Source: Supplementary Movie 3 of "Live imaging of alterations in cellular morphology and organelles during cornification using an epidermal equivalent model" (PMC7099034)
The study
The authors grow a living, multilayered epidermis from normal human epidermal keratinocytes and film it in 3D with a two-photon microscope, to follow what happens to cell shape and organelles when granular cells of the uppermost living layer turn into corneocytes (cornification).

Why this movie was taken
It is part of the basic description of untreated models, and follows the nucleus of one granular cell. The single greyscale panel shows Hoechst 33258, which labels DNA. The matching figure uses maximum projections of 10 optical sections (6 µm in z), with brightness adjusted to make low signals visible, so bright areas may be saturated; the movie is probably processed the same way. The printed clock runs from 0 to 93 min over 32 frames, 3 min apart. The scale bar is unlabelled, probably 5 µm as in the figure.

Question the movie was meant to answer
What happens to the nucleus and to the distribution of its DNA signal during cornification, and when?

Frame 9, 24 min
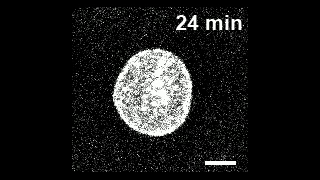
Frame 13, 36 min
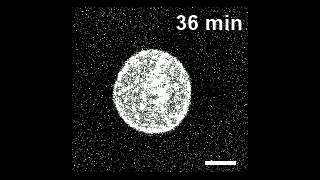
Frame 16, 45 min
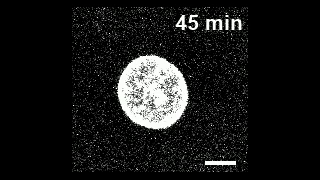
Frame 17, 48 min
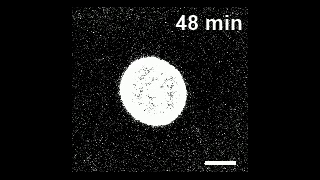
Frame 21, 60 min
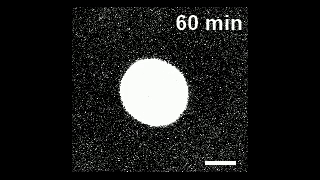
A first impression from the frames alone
The nucleus switches abruptly from stable to contracting, and a thick peripheral DNA shell forms as it contracts. Seen: the outline and central chromatin pattern barely change for about 36 min. Between 39 and 48 min the outline then loses nearly a third of its projected area, while the Hoechst rim thickens from a thin edge to a broad shell and the dimmer zone inside it persists until 45 min. Known: peripheral ring condensation is described as an early stage of apoptotic chromatin condensation, but here there is no break-up into separate masses. Per the notes, the companion side view shows the nucleus getting taller, so it rounds up before it loses much volume. Inference: a rapid trigger, such as a calcium or pH change, swelling of the cell, or altered cytoskeletal force on the nucleus, starts rounding and ring condensation together. Cornification may borrow the first step of apoptotic condensation and then stop short of fragmentation. Projection through a rounder nucleus and saturation exaggerate how thick the rim looks.

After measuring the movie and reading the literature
Dying skin-cell nuclei briefly show bright DNA rims
In 5 of 6 skin cells measured while turning into dead surface scales, the nucleus narrowed and its DNA stain brightened into a thin rim for a few minutes (much longer in one cell lacking filaggrin) before the nucleus flattened and looked filled; the cause is untested.

The cause of this event could not be tested: no movie reports calcium, pH, caspases, force or a DNA-independent chromatin tag. What follows is form and timing.

When a granular skin cell becomes a corneocyte its nucleus narrows suddenly. In the main movie the outline is nearly steady for 39 min, then loses 28% of its projected area in 9 min and stops. All six cornifying nuclei measured narrow. The broad white shell in the main movie is largely a product of display saturation.

A thinner rim is real. Five of six cells show it in barely saturated images; two non-cornifying nuclei do not change. In movie 4, cells C and D, rim contrast doubles at constant width and internal clumps brighten too. In movie 5 contrast reaches 3.7. In movie 2, probably the main-movie cell, it jumps from about 2 to 4.9, but only at 48 min; at 42 and 45 min it is no higher than before. The movie 11 control cell shows only a weak rim in one frame, and its printed figure shows no strong ring. The event is therefore not universal, or is too brief for 2-min sampling.

Four cells have side views. The middle of the nucleus goes nearly dark in three and partly so in the control. Area times height does not fall before flattening in three of four, rises above its own baseline only in movie 5, and falls in the filaggrin-knockdown cell while its ring persists. That last cell had a ring before its shape change began, and its rim brightened during contraction. It therefore cannot support a simple order of swelling, ring, then shrinkage. Cytoplasmic dye falls before narrowing in two of four cells only.

My best reading, about 45% likely, is that chromatin compacts onto the envelope and internal clumps as the nucleus rounds up, and that flattening then presses the two lids together so the nucleus looks filled. Better visibility of a pre-existing edge layer, more dye entry, and an aborted apoptosis-like condensation all remain open. Swelling as the driver is inference.

The paper reports z-expansion and xy shrinkage and prints the ring in Fig. 1c, Fig. 2d and Supplementary Fig. 5a, without mention in the passages I read. Figs. 3-6 were not opened because calls ran out. The nearest opened study, PMC8184862, shows rapid shrinkage of tagged keratinocyte nuclei, with no hollow stage in the passages read. What is left as new is the transient rim and hollow stage. Unsaturated fast stacks of tagged histone and lamin would decide it.

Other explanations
1. Geometry (about 20%): a thin edge layer, present from 0 min, shows better when the nucleus is taller. For: baseline ring ratio ~2 in movie 2 and 3.8 in the thick FLG-KD nucleus. It could also act in movie 4 projections, since side walls are blurred less than lids. Against: rim display brightness rises ~4x in C and D and clumps brighten too. Not excluded as a main contributor.
2. Caspase-type stage-I ring condensation that stops short (first reader; about 15%). For: rim without break-up, starting with narrowing in 3 cells. Against: no early volume loss in 3 of 4 cells. No caspase data; untested, not excluded.
3. Hoechst entry or binding change (about 15%). For: in 1 cell tested (movie 2) summed xz Hoechst rises 110 to 263 between 36 and 48 min, more than the ~1.4x expected from shrinkage; Fig. 1h shows the rise. Against: in C the interior also brightens, but less than the rim; clumps brighten. Needs a dye-independent tag.
4. Purely saturation and projection (<5% as the whole). It does explain the broad white shell in the main movie; thin rims exist in unsaturated images.
5. Actomyosin/lamin-dependent shrinkage (PMC8184862): may drive narrowing and later volume loss; compatible with the FLG-KD volume fall; not tested here.

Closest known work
Nearest opened besides the source: PMC8184862 (passages): tagged lamin A and H2B in rat keratinocyte cultures show nuclei shrinking within 40 min, mean volume loss 68.5%, prevented by disrupting Akt1/actomyosin. Same: rapid nuclear shrinkage in keratinocyte death. Left as new: a transient bright DNA rim and hollow side view before flattening; none was found in the passages read, but its figures were not seen.
PMC7099034 (source, opened): contraction reported, ring printed but undescribed in passages read.
PMC5919969 (passages): calcium rise with intact nuclear structure; no ring found.
PMC10744242 (passages): calcium then acidification, DNA degradation; no ring found.
PMC9102150 (passages): bulk water rises early in isolated SG1 cells but with little thickness change in vitro, which is mixed evidence for swelling.
PMC8508646 (not opened): nuclear collapse in apoptosis. Apoptotic ring condensation is from memory; searches did not retrieve the primary paper.

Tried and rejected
Heights in a check sometimes caught one lid only (movie 2, FLG-KD) and were replaced by; movie 11 control was measured only in a check, so its heights are weaker. Rim widths in a check failed (NaN), redone in a check. FLG-KD area 7754 at 28 min is an outlier (5431). FLG-KD ratios at 24-32 min divide by near-background values and are qualitative. Rejected: a thick DNA shell; true chromatin refilling (merged lids would look filled); my earlier claim that the ring belongs to the swollen state and not to contraction, which rested on one FLG-KD cell and is contradicted by its rim brightening during contraction; a general rise in nuclear volume (1 of 4 cells).

